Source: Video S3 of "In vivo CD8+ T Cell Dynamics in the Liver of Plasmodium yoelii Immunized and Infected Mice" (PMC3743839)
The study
The authors use intravital confocal microscopy of the exposed liver in anaesthetised mice to examine CD8+ T cells in naïve mice, in mice immunized with attenuated malaria sporozoites, and after transfer of T cells into other mice.

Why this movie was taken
It is one of a set comparing naïve livers with livers immunized in different ways. This BALB/c mouse was immunized intravenously with radiation-attenuated P. yoelii sporozoites (Py-RAS; one priming dose and two boosters) and imaged about 2 weeks after the second booster. Green: CD8+ T cells, labelled in the living animal with injected PE-conjugated anti-CD8a antibody. Red: hepatocyte mitochondria (MitoTracker). Blue: nuclei (Hoechst). Single panel, recorded as repeated Z-stacks over time and shown as a 3D projection. A colour bar marked "Time" is at lower left and a clock at lower right; the clock is hard to read in the first frame and shows about 26 min in the last. The frame interval is not stated. Scale bar 20 µm.

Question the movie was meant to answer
What shape do CD8+ T cells have in the liver of a Py-RAS immunized mouse, and how do they behave over time?

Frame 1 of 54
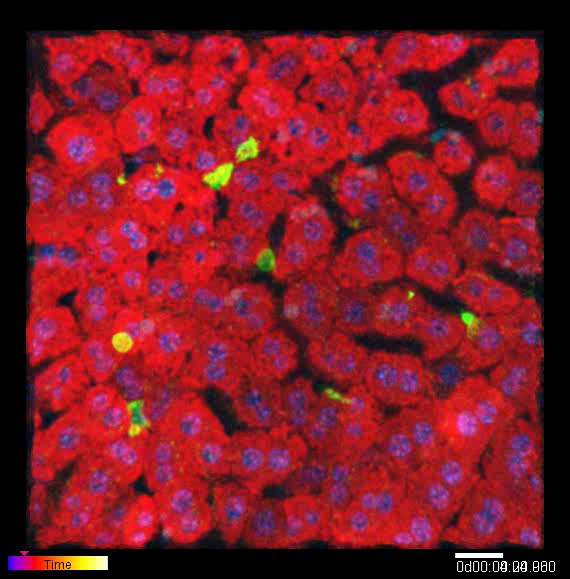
The liver of an immunized mouse is being surveyed by CD8+ T cells. Hepatocytes, packed with MitoTracker-labelled mitochondria and often binucleate, form plates separated by unlabelled channels, mostly sinusoids. From other work, these capillaries are narrow, slow-flowing and lined by fenestrated endothelium, so T cells can crawl along them and touch hepatocytes without fully leaving the blood. Irradiated sporozoites invade hepatocytes but arrest there; repeated doses build a CD8+ T-cell population that can recognise parasite peptides on infected hepatocytes. The movie asks what shape these cells take two weeks after the last booster, and whether they patrol or stay put.

Anti-CD8a marks roughly seven or eight cell-sized bodies, scattered rather than massed around one hepatocyte. Several are angular or drawn out: two neighbours nearly touch, another is stretched thin, and one has an irregular, lobed outline. At least two are rounded. This mixture suggests that many are polarised, probably adhering or crawling, while the round ones may be resting or only loosely attached. Some lie in or beside sinusoids; others seem to overlie hepatocytes, but the projection cannot show whether they are inside the plate. Small CD8a-positive specks could be protrusions or fragments. Migration cannot be judged yet.

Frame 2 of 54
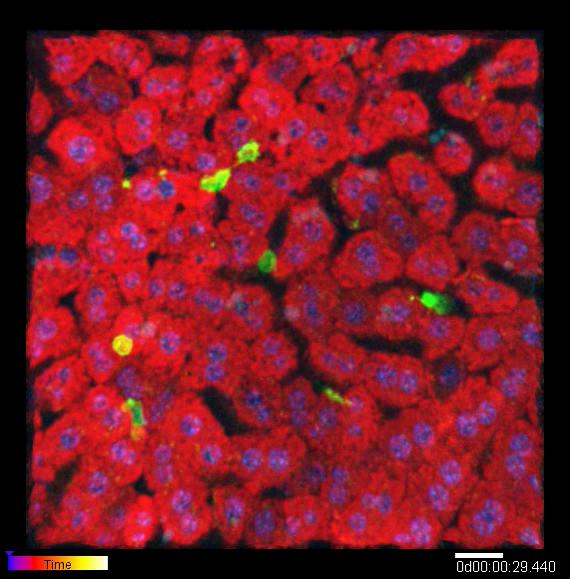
One CD8+ T cell changes position along a sinusoid while most of the others hold their places. It lies between the hepatocyte plates with a compact, bright end and a broader, dimmer body; in the first image that stretch is empty and a CD8a-positive cell sits roughly 15 µm away at its other end. If they are the same cell, this is probably crawling on the endothelium.

The order needs a correction: the time-bar pointer stood further along in the first image, which probably shows about 4 min, whereas the clock now reads 29 s. Real movement would then be from the present position to the earlier-shown one, at about 4 µm/min, a plausible crawling speed.

The rounded cells barely shift, suggesting arrest or weak motility. The neighbouring pair now seems joined by a thin CD8a-positive strand, possibly a protrusion. No hepatocyte visibly responds.

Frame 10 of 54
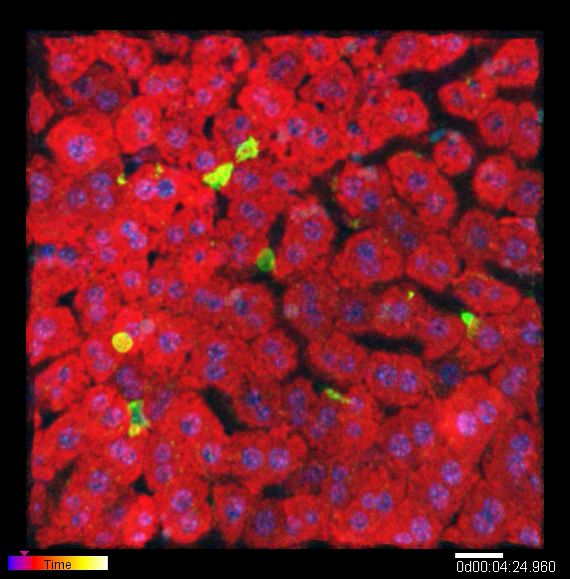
The T cell in the sinusoid is crawling as a polarised cell, advancing about 16 µm in just under 4 min (roughly 4 µm/min), which supports the corrected order. Its broad, dim end leads and its compact CD8a-rich end trails, probably as a uropod. A thin strand stretches from this rear to CD8a-positive specks, then is no longer visible; the nearer speck draws back toward the stationary one, and a single speck remains. The rear was probably stuck to the wall and shed a little membrane as it pulled free. The front now overlaps a hepatocyte, perhaps in a passage above or below it.

Most other T cells hold their sites, though the close pair and the lobed cell change outline, so arrest does not mean inactivity.

One hepatocyte abruptly brightens, with MitoTracker signal spreading over its nucleus. Mitochondrial depolarisation and dye release, perhaps from photodamage or cell injury, could explain this; no labelled T cell visibly touches it, so there is no evidence of CD8+ killing.

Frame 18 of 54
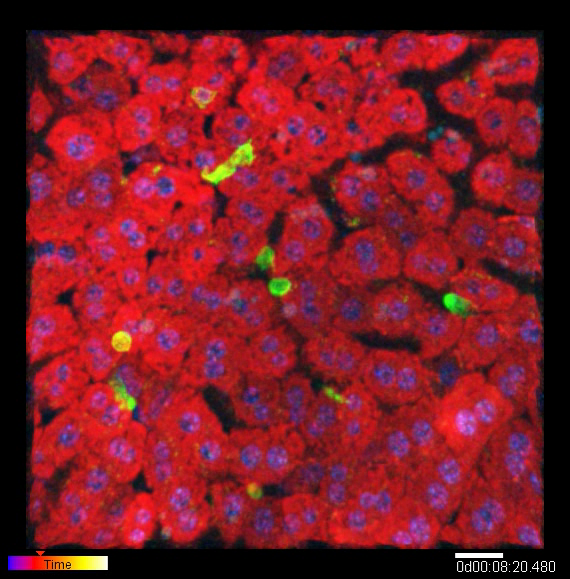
The CD8+ T cells are now switching between crawling and pausing. The crawler backs off the hepatocyte into the open sinusoid, about 9 µm in roughly a minute, then nearly stops. Its compact CD8a-rich end now leads, so my uropod label no longer holds firmly: the cell either reversed polarity or that end was never a fixed rear. The speck it left behind fades.

The lobed cell, settled before, stretches out and shifts about 10 µm, dim end first and bright end trailing. Arrest is therefore reversible, although the round cell still has not moved.

Other T cells enter the view. One appears at a sinusoid junction and moves about 5 µm within a minute, ending against a stationary cell. A ring-shaped cell appears among hepatocytes and stays. Blood flow or another depth could have delivered both. In the last minute, the close pair becomes one continuous band as the lower cell elongates, probably contact rather than fusion.

The brightened hepatocyte persists without touching a labelled T cell.

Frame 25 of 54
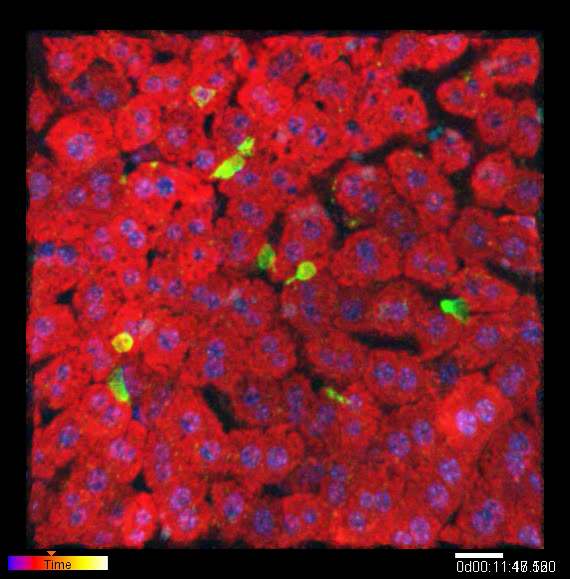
One of the two CD8+ T cells meeting at the sinusoid junction leaves its neighbour and crawls about 12 µm in three minutes, at a steady 4 µm/min much like the first crawler. Its rounded body leads and a thin CD8a-positive tail lengthens behind it, pointing back to the junction. The rear is probably still anchored to the wall as a uropod or retraction fibre while actomyosin drives the body forward. The cell now overlaps hepatocytes, but the projection cannot show whether it has left the sinusoid. Its neighbour stays, so this contact was brief.

The close pair begins to separate again, which favours contact over fusion: the lower cell shortens and the upper one shrinks to a small lobed remnant still touching it, perhaps moving in depth. The lobed cell draws in its rear, while the earlier crawler mainly reshapes in place.

A small rounded cell beside a sinusoid, caught in only one image, is gone within a minute, perhaps carried off in the blood or passing through the imaged depth. The other round cell remains arrested, and the brightened hepatocyte is unchanged.

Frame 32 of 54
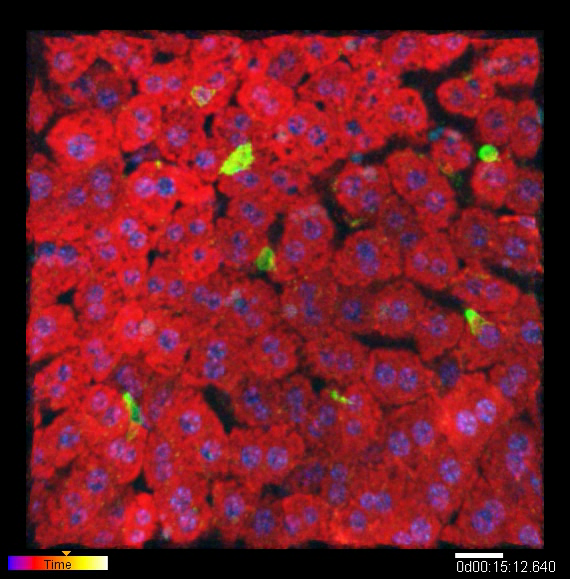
Several CD8+ T cells leave the view, showing that even long arrest can end. The tailed cell advances about 8 µm in one minute, twice its earlier pace, while its tail thins into a beaded strand. It then stalls for a minute and is gone by the next image, leaving a row of CD8a-positive specks where the strand lay, as if the stuck rear had broken up. The round cell that had not moved all movie is also gone by now. Loss of adhesion into the blood is likely, but movement to another depth would look the same.

Two polarised cells keep crawling, and one reverses. In the lobed cell the CD8a-rich end switches to the opposite pole; the cell then slides back along the plate, elongating to nearly 20 µm. The first crawler moves about 10 µm back over a hepatocyte. In both, the dim end now leads and the CD8a-rich end trails, which restores the uropod reading; the switch suggests the uropod re-forms at whichever end becomes the rear.

A newcomer enters at the tissue edge, covers about 20 µm, then rounds up and slows beside a hepatocyte. Near the centre, a very long CD8a-positive body and two rings occupy a sinusoid in a single image, perhaps passing cells distorted by the slow Z-scan. The close pair merges in outline again; the brightened hepatocyte fades only in step with its neighbours.

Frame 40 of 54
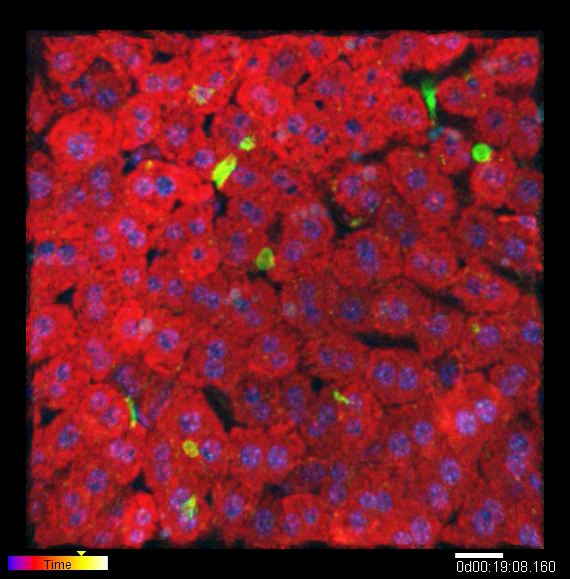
One CD8+ T cell crawls fast along a sinusoid. It emerges as a faint, ragged streak against a hepatocyte and covers roughly 27 µm in three minutes, about 9 µm/min and twice the earlier crawlers' usual speed. Its broad front fans out while the rear draws into a thin strand, which breaks and leaves CD8a-positive specks behind. This supports membrane shedding from a stuck rear, with actin protrusion probably driving the front.

The first crawler rounds up over its hepatocyte, then shrinks to a speck, and the lobed cell loses its dim front, leaving a thin bright streak. Both are probably slipping out of the imaged depth front first, uropod last, although detachment is possible for the crawler.

The close pair separates again, strengthening contact over fusion. The edge newcomer stays nearly arrested as a sphere. Two further cells appear among hepatocytes in the lower tissue; one remains in place for about three minutes. Exchange therefore continues without visible clustering.

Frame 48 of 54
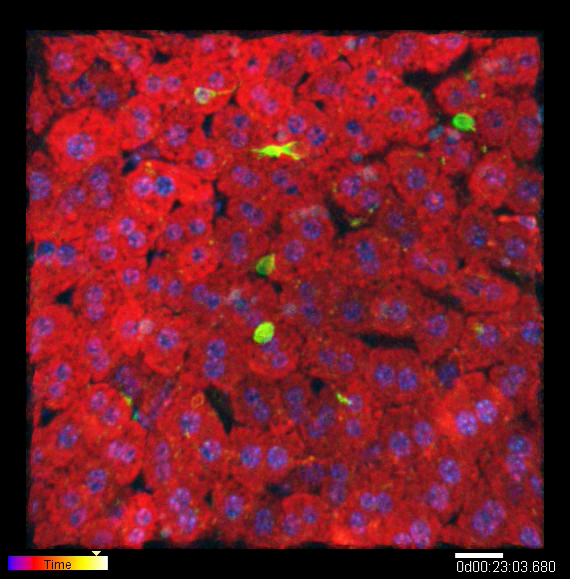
Arrested CD8+ T cells are starting to crawl again. The close pair at last leaves its site as one body, travelling about 23 µm across the hepatocytes (roughly 6 µm/min). It trails a thin strand at first, then extends a forked front, probably actin-driven protrusions probing for adhesion. The "pair" may have been one cell bridging two depths, but each part was once as large as a whole T cell, so one partner could have slipped out of view.

The edge newcomer also repolarises. Its sphere creeps about 7 µm, pauses while a short stalk grows behind it, then advances another 7 µm in the last minute with the stalk's site left as a CD8a-positive speck, again suggesting a stuck uropod that tore free. The ring-shaped cell stays put but shows a clear thin strand about 12 µm long.

The fast crawler turns at the sinusoid junction, covering about 12 µm in a minute, thins against a hepatocyte's edge and is gone by 22 min. A CD8a-positive body reappears where the first crawler shrank from view, so that cell may have changed depth rather than detached. The two lower cells disappear and a bright round cell appears centrally, so turnover continues. Nearby, an angular cell stays put, merely reshaping. The brightened hepatocyte has dimmed to near its starting level, so the change was not lasting.

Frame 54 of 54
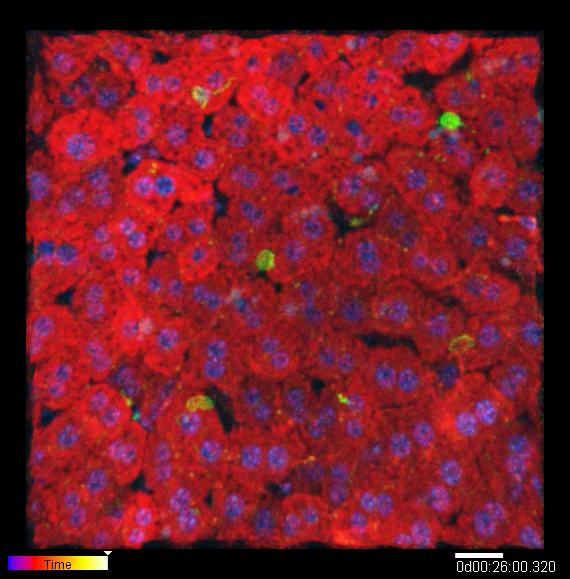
The CD8+ T cells are still exchanging and reshaping as the movie ends, with no swarm around any hepatocyte. The forked cell glides another 8 µm or so in a minute, narrowing to a spindle, then is gone a minute later, leaving faint CD8a-positive specks. Front-to-rear contraction probably carried it to another depth, again shedding membrane, though detachment is possible.

The edge newcomer creeps only about 6 µm in three minutes and keeps a short trailing stalk, so its uropod is probably still tethered. The angular cell retracts its point and rounds up in place. The bright central cell vanishes within a minute, and another at the tissue edge comes and goes.

A cell appears in the lower sinusoid for one image. A faint CD8a-positive outline already lay on that sinusoid's rim a minute earlier, and there a rounded body with a thin thread toward a hepatocyte nucleus now grows into a lobed outline. It is therefore more likely a cell rising from another depth than the sinusoid cell climbing out. A second outline opens among hepatocytes about 8 µm from where the first crawler vanished, perhaps the same cell returning.

Overall, these immunized-liver T cells alternate between elongated crawling and rounded arrest, consistent with patrolling.

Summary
CD8+ T cells survey this liver by crawling among hepatocyte plates, with at least some travel along sinusoids, and by pausing for minutes. Early on, one polarised cell advances about 16 µm by 4:24, its CD8a-rich rear trailing, probably a uropod. By 8:20 it has backed into the sinusoid and a lobed neighbour has begun to move. By 11:46 a tailed cell has left a stationary cell at a sinusoid junction. By 15:12 that tailed cell and a long-arrested round one have disappeared, and the lobed cell has reversed, its CD8a-rich end switching poles. By 19:08 another cell has crawled along a sinusoid at about 9 µm/min, twice the usual early speed, shedding CD8a-positive specks. By 23:03 the "pair", perhaps really one cell, has departed and a rounded newcomer has restarted. At 26:00 several new outlines are visible, but the angular central cell beside the sinusoid has kept its site while reshaping, and a thin stretched body has not moved all movie. Cells come and go through blood or depth, and no cluster forms around a hepatocyte.

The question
CD8+ T cells here take mixed, changing shapes: elongated, lobed or tailed when crawling, and mostly rounded or angular when arrested. They migrate at roughly 4–9 µm/min with briefly faster bursts, stop, restart and sometimes reverse, while some hold one site for many minutes. For this field the movie answers clearly, though images renew only about once a minute, so faster events are missed. Frames 10 and 18 show crawling and reversal, 25 the tail, 40 fast crawling beside arrested cells, and 48–54 restarting. Frame 1 is out of sequence and repeats 4:24. In the companion naive-liver movie most CD8+ cells are rounded and hold their places, which fits an effect of immunization, but that is one field against one. From other work, liver-resident memory CD8+ T cells are amoeboid and crawl in sinusoids, whereas effector-memory cells are rounded (PMC7527534); the polarised crawlers resemble the former, but no residency marker is shown. Projection hides whether cells are in sinusoids or tissue. Patrolling is an interpretation; antigen recognition is not shown.

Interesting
1. Crawling cells leave CD8a-positive specks after their tails stretch or break, most clearly the beaded strand at 12–13 min. This could be membrane torn from an adherent uropod, perhaps leaving cues for other cells; neutrophils shed migrasomes in mouse liver vessels (PMC11473597). I am moderately confident of shedding; antibody aggregates are an alternative. Test with T cells carrying a membrane fluorophore, with and without LFA-1 blockade.

2. A ring-shaped CD8a-positive body arrives at 5:24 around a hepatocyte nucleus already visible there, stays to the end, and shows a clear thin strand roughly 12 µm long from about 22 min. It could be a flattened, lodged T cell or a CD8a+ dendritic cell. My confidence in either identity is low. Co-label CD3 and CD11c, with endothelium marked to show location.

3. One hepatocyte brightens abruptly by 3:26, with MitoTracker signal over its nuclei, then fades to about its starting level by 21 min. Nearby nuclei fade too, but less, so bleaching explains only part of the decline. Transient depolarisation or photodamage is possible; no labelled T cell was within about 45 µm at onset. I am confident of the brightening, not its cause. Combine TMRM with a death dye and vary laser dose.

